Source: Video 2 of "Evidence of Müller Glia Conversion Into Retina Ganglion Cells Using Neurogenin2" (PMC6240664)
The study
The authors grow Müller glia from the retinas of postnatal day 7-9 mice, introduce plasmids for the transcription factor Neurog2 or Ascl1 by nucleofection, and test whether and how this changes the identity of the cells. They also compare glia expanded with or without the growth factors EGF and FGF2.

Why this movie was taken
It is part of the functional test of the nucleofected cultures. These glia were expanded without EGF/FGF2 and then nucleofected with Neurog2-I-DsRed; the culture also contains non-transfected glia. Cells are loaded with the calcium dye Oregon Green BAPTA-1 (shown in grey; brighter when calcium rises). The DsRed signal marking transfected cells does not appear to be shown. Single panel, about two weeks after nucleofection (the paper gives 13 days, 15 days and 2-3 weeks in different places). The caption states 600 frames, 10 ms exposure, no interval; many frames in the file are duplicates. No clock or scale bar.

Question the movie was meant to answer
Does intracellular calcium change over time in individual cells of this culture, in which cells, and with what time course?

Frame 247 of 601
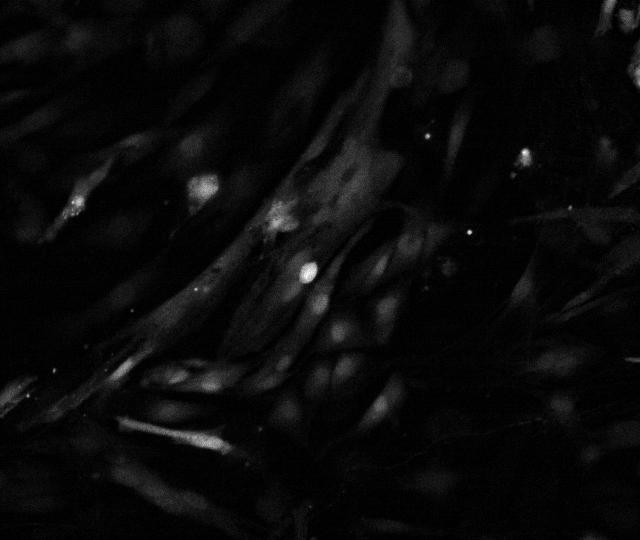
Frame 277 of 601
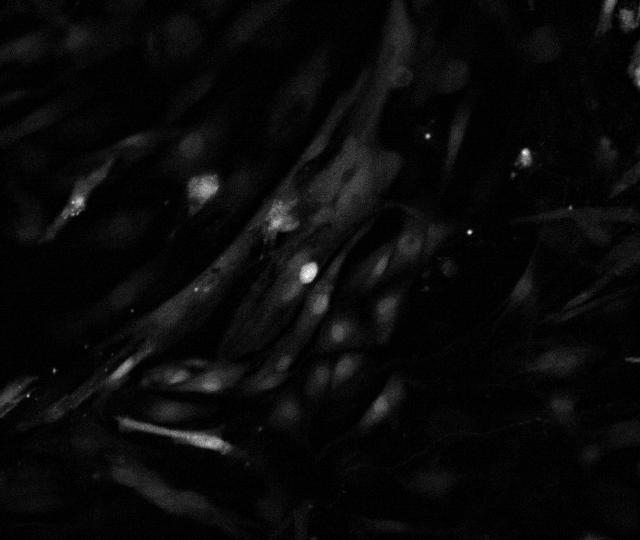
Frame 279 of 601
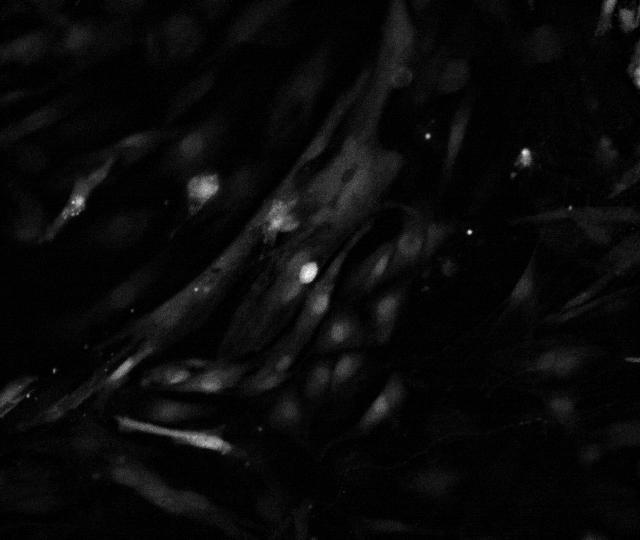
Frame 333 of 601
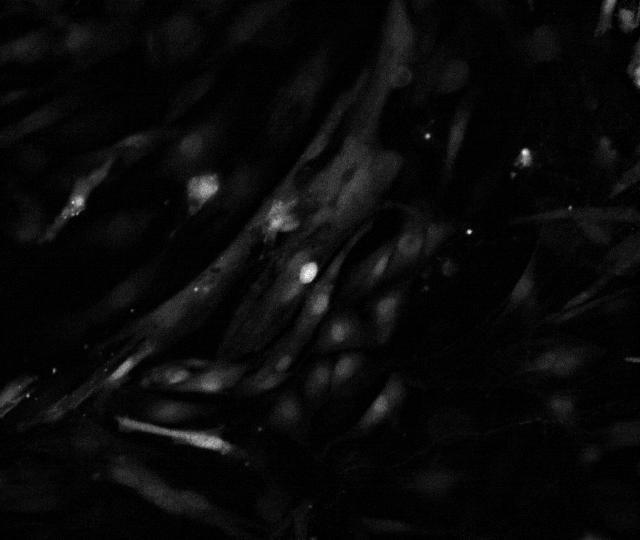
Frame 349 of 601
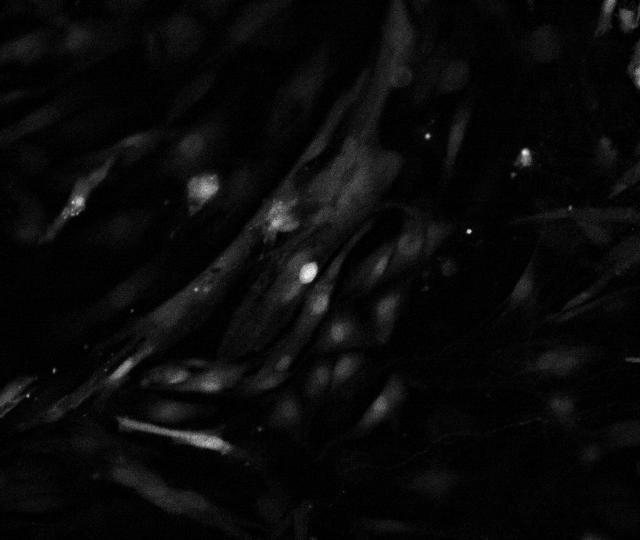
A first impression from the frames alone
One cell holds a steady signal, then starts a smooth fall to about 30% below its starting level. Seen: the cell is level until about frame 250, then falls by about 5% at 279, 11% at 333, 24% at 469 and 30% at 601, slowing toward the end. The ovals beside it change little, and the fall runs unbroken through the embedded cell's second event. Bleaching from the first exposure does not predict a delayed onset in one cell. Inference: a period of raised calcium may be ending, as ER release or calcium entry shuts down and pumps prevail. A sudden dye leak or a change in height could look alike. The onset follows the embedded cell's first event by about 150 frames, but one coincidence cannot show a link.

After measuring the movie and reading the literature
Glial cell's calcium fall, already plotted in paper
In this movie one of eleven measured cells, a slender cell the authors call unmodified glia, holds a steady calcium signal and then dims smoothly, and the paper's Figure 4F already plots what is almost certainly this same cell, including the earlier rise that the movie leaves out.

First, what could not be tested: there is no calcium-insensitive dye, membrane test or drug in these files, so calcium is inferred from one indicator and the cellular mechanism is open.

In this movie 1 of 11 measured cells, a small slender cell above two bright ovals, holds a steady signal and then dims; the other ten change by at most 6%. The signal is flat to frame 220, leaves its plateau at frame 247 (95% range 242-254) and decays with a time constant near 248 frames, about 2.5 s, to roughly 70% of its early level. Both halves of the cell fall together. Drift is at most 0.04 pixel and vertical width does not grow. Bleaching from the first exposure fits far worse. Two other cells show very small delayed falls, 2% or less, so a slight shared change may exist, but it is too small to explain this cell.

The first reader guessed that a period of raised calcium was ending. The movie alone cannot show that, because it opens with the signal already high. Figure 4F supplies the missing half. Its green trace, labelled as a Müller glial cell, starts level, rises at about 1.9 s, stays high and falls from about 8.5 s. In both movies the induced neuron's two jumps line up with the published traces if each movie starts at 6.0 s. On that clock the slender cell follows the green trace at r = 0.9993. Among 1172 tiles of the field, only three pass a strict match, all on this cell, and the green arrow touches its left edge.

Some measurements do not fit neatly. The published fall is about 14%, mine 29%, which would need a larger region or a brightness offset; I could not settle which. One distant tile also correlates at 0.98, though only 0.81 after detrending. Figure values were read by eye.

So the fall is very probably the recovery limb of a slow glial transient that the authors plotted and called suggestive of metabotropic responses. The glial rise came about 5 s before the neuron's first event, so that event did not start it. Whether store release or calcium entry sustained the plateau is untested. In the companion movie, 6 of 11 selected sites rise and then fall slowly, but none repeats the flat plateau. Müller glia in developing retina show transients of 3-5 s. The finding is real but already in the source paper; only a measured onset and time constant, in one cell, are added.

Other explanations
Dye leak or membrane failure: not testable here. For: smooth monotonic fall. Against: Fig 4F shows a rise from a level baseline first, and the fall slows toward about that baseline; leak after a true rise is not strictly excluded. About 4%. Focus or height change in one cell: against, drift <= 0.04 px, no vertical broadening, 10 of 10 other measured cells within 6%; about 2%. Photobleaching: against, flat for about 247 frames, undelayed exponential rejected by dAIC 521. Cell 205,188 loses 5.7% in a straight line from the start and shows what slow loss looks like. Under 1%. Stray light from ovals: they change only -1.2 and -1.9%; under 1%. Trigger by the embedded neuron: its first event comes about 5 s after the glial rise starts, so it did not start the rise; an effect on when the fall begins is one coincidence, untested.

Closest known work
PMC6240664 (source; passages and Fig 4 opened): almost certainly the same cell and event, over the full 12 s. What is left: a measured onset and time constant for one cell. PMC4566075 (passages opened): Müller glia in developing retina show spontaneous and wave-driven GCaMP3 transients of ~3-5 s; same seconds scale, but intact retina with neurotransmitter drive, and only a small, non-significant effect of mGluR block at P9. PMC8806189 (passages opened): spontaneous and wave-associated Müller transients in intact retina; same cell type, no culture. PMC4831842 (opened; none of my search words found, so only its abstract informs this): glutathione-evoked calcium shifts in chick Müller cultures; evoked, other species.

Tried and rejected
Line, undelayed exponential, hinge and sigmoid fits; drift and broadening; background choice; splitting the cell (both halves fall together); stray light; field tile scan; matching every tile to the figure trace. The transient search found the embedded cell's two visible events, so the method detects a known case. Dropped after re-checking: 'predicted asymptote excludes leak' (supportive only), and the wording that no other cell changes at all near frame 220-250 (two change by 2% or less).

